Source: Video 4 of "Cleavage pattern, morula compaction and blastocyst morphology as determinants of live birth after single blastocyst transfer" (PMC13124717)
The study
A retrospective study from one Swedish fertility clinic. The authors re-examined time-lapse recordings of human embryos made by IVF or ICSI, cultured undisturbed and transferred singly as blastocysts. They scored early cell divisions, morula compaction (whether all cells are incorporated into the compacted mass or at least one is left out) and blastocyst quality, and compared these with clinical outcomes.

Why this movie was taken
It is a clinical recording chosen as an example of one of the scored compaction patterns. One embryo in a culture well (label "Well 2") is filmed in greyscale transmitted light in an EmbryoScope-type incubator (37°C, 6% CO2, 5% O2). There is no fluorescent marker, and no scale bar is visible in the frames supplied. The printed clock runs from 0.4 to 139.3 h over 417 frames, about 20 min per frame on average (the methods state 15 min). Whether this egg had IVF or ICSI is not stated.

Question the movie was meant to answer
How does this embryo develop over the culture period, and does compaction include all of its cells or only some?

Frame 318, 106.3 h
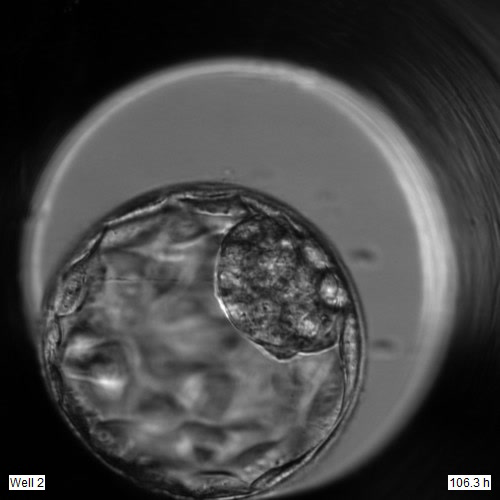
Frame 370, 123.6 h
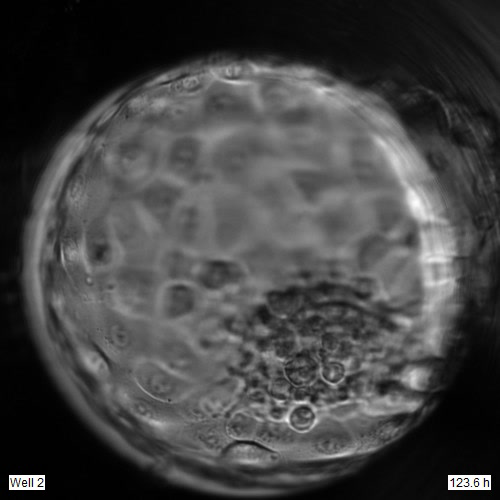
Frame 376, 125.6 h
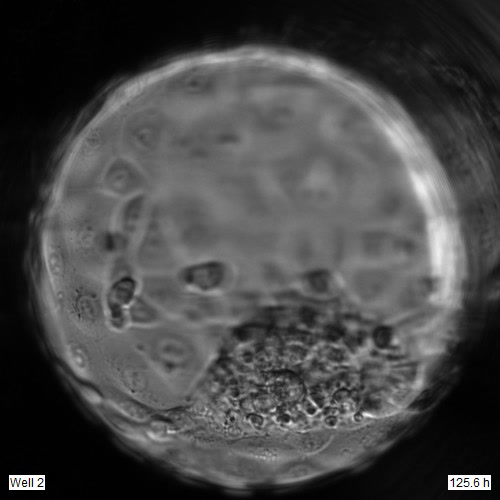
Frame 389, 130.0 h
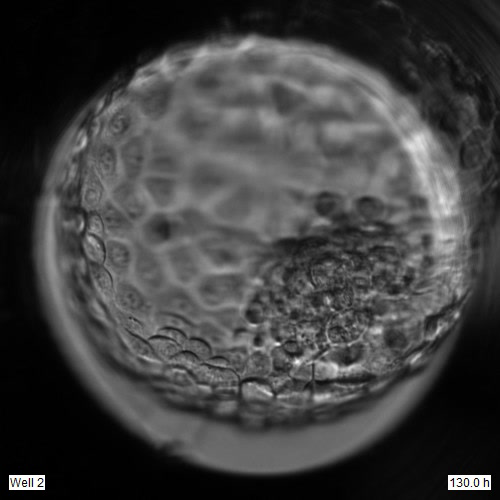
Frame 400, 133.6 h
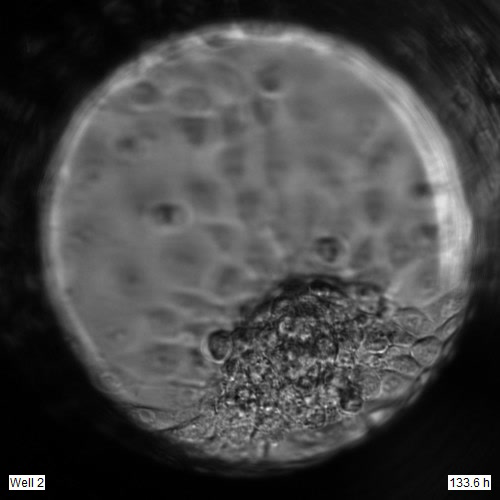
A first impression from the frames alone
Emergence from the zona follows a collapse, and the inner cell mass side leads. Seen: the embryo loses about 30% of its diameter by about 119.0 h and leaves the stretched zona as a wide ring that looks interrupted on one side. Within little more than an hour it refills and bulges through that side. At 121.0-122.6 h a constriction divides it, with the inner cell mass in the emerging lobe. Established: zona escape is usually explained by sustained expansion plus thinning or lysis. Inference: here either a zona breach relieved the load and let the embryo recoil, or the collapse let it reseat against a weak spot so that refilling drove emergence. Local zona weakening by cells near the inner cell mass could explain why that side led, but so could chance orientation after recoil.

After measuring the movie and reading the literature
Human embryo deflates, refills, then leaves its shell
In one human embryo, an abrupt deflation inside the stretched shell, which was already broken in the first deflated frame, was followed over about four hours by refilling and exit with the inner cell mass in the leading part; what caused what was not resolved.

A human blastocyst must leave its shell, the zona, before it can implant. In this one embryo the exit follows a large deflation. Two tests needed for a causal claim could not be run: other focal planes, to time the first gap, and a series of hatching embryos. Cause is therefore untested.

What is seen: at 118.3 h the embryo fills the stretched zona, at 118.6 h it has partly peeled away, and at 119.0 h it is a compact body in a large empty ring. By eye its diameter is about 74% of the ring's; the automatic mask failed. It refills by about 120.0-120.3 h, bulges through the right side, is waisted from 121.0 to 122.6 h with the inner cell mass in the leading lobe, and is round by 123.0-123.3 h. The well stays in place. The observation holds, 1 of 1 exits.

The zona outline is already broken in the first collapsed frame, before refilling, at the upper right. Refilling therefore did not make the first gap. Whether the gap preceded the loss of volume is unresolved, because both fall in one 20-minute interval.

I looked for an earlier breach. At 109.0 h the signal beyond the right rim jumps from 3.7 to 12.2 grey levels, which looked like herniation. But the embryo had just moved onto the dark well wall. The rim later shows a continuous zona line, and the strip reads 18.5 even then (frame 347). An early breach is possible but not shown.

The inner cell mass leads, but it projected near the middle in the hours before collapse and came to the right during recoil and refill. This favours reseating or chance over digestion by nearby cells. In one plane it is only an inference, and at 106-109 h the inner cell mass lay nearer that side.

There is no independent repeat: 0 of 3. Video2 is this same recording despite another caption. One of the three may have a small outpocketing opposite its inner cell mass, which would count against a rule. This embryo also collapsed after exit, at 127.6 h.

The paper does not report the event in the text searched, either figure or the supplement. Collapse-made zona slits are already discussed (PMC5383253), human hatching sites are reported with conflict (PMC7015891), and collapse is common in human blastocysts (PMC10546075). What is left is a clear single example of known behaviour.

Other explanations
The first three concern order and divide the case; 4 and 5 concern site and origin and can overlap with them.

1) Breach, with or without herniated cells, clearly before the collapse (from about frame 326, 109.0 h): about 30%. FOR: a step beside the bead and cellular texture over the dark wall appear abruptly; the strip beyond the right rim changes from 3.7 to 12.2 grey levels between 325 and 326, with wall controls at 2.5 or below in 326-341; the gap in 355 opens beside a similar bead. AGAINST: in 326 the whole embryo moved right onto the wall; in 342-347 the right rim shows a continuous fine zona line; and the strip still reads 18.5 in 347 with that continuous line, so the strip does not report a breach.

2) Breach and collapse within the same 20-min interval, either first: about 50%. FOR: both appear between 354 and 355. AGAINST: no frame resolves it.

3) Collapse first, with refilling then making the opening: about 10%. AGAINST: the gap is present in 355, before refilling. Refilling may still have widened it. (About 10% is left for other orders, such as an out-of-plane gap of unknown age.)

4) Lysis by cells near the inner cell mass fixed the site: about 10%. FOR: that side leads. AGAINST: its central projection in the hours before. No test of lysis is possible here.

5) Laser or handling: about 10%. FOR: the embryo jumps and debris is displaced between 106.3 and 106.6 h, so the dish may have been disturbed. AGAINST: no laser or assisted hatching in the text read or searched, and a smooth in-plane zona in 319-325. No record for this embryo is available.

6) Imaging artefact: under 3% for collapse and exit.

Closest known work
NEAREST: PMC5383253 (passages opened), mouse time-lapse of 8-shaped hatching. It states that a zona slit formed by collapse was considered a potential opportunity for hatching, citing earlier work, and relates hatching site and collapse to inner cell mass form. Same: collapse tied to zona opening, and site relative to the inner cell mass. Differs: mouse; collapse mostly of the outside lobe.

PMC7015891 (passages opened): hatching sites of 1,827 mouse blastocysts; cites human reports that the site is near the inner cell mass and others that it is usually opposite, and human rupture-type hatching. Differs: mouse data, no collapse timing in the passages read.

PMC10546075 (passages opened): spontaneous collapse in 37.0% of human blastocysts; role in later hatching called unclear. Differs: outcome-based.

Not opened, abstracts only: PMC5760060 (human 8-shaped blastocysts with inner cell mass incarceration); PMC13025827 (inner cell mass herniation through a laser opening).

LEFT AS NEW: only the timing in one human embryo, with a zona gap already visible in the first collapsed frame.

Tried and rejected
Circle fits to test whether the right rim protrudes before collapse: unstable, jumping between contours, not used. Automatic area masks: failed or merged objects, not used. Strip intensity beyond the right rim as a breach detector: rises at 326 but also reads 18.5 in 347, where the zona line looks continuous, so it fails its own check; the control above the rim also drifts to 5.3 in 353. Video2 as a replicate: identical recording. Several focal planes, a record of assisted hatching, and a series of hatching embryos were not available.

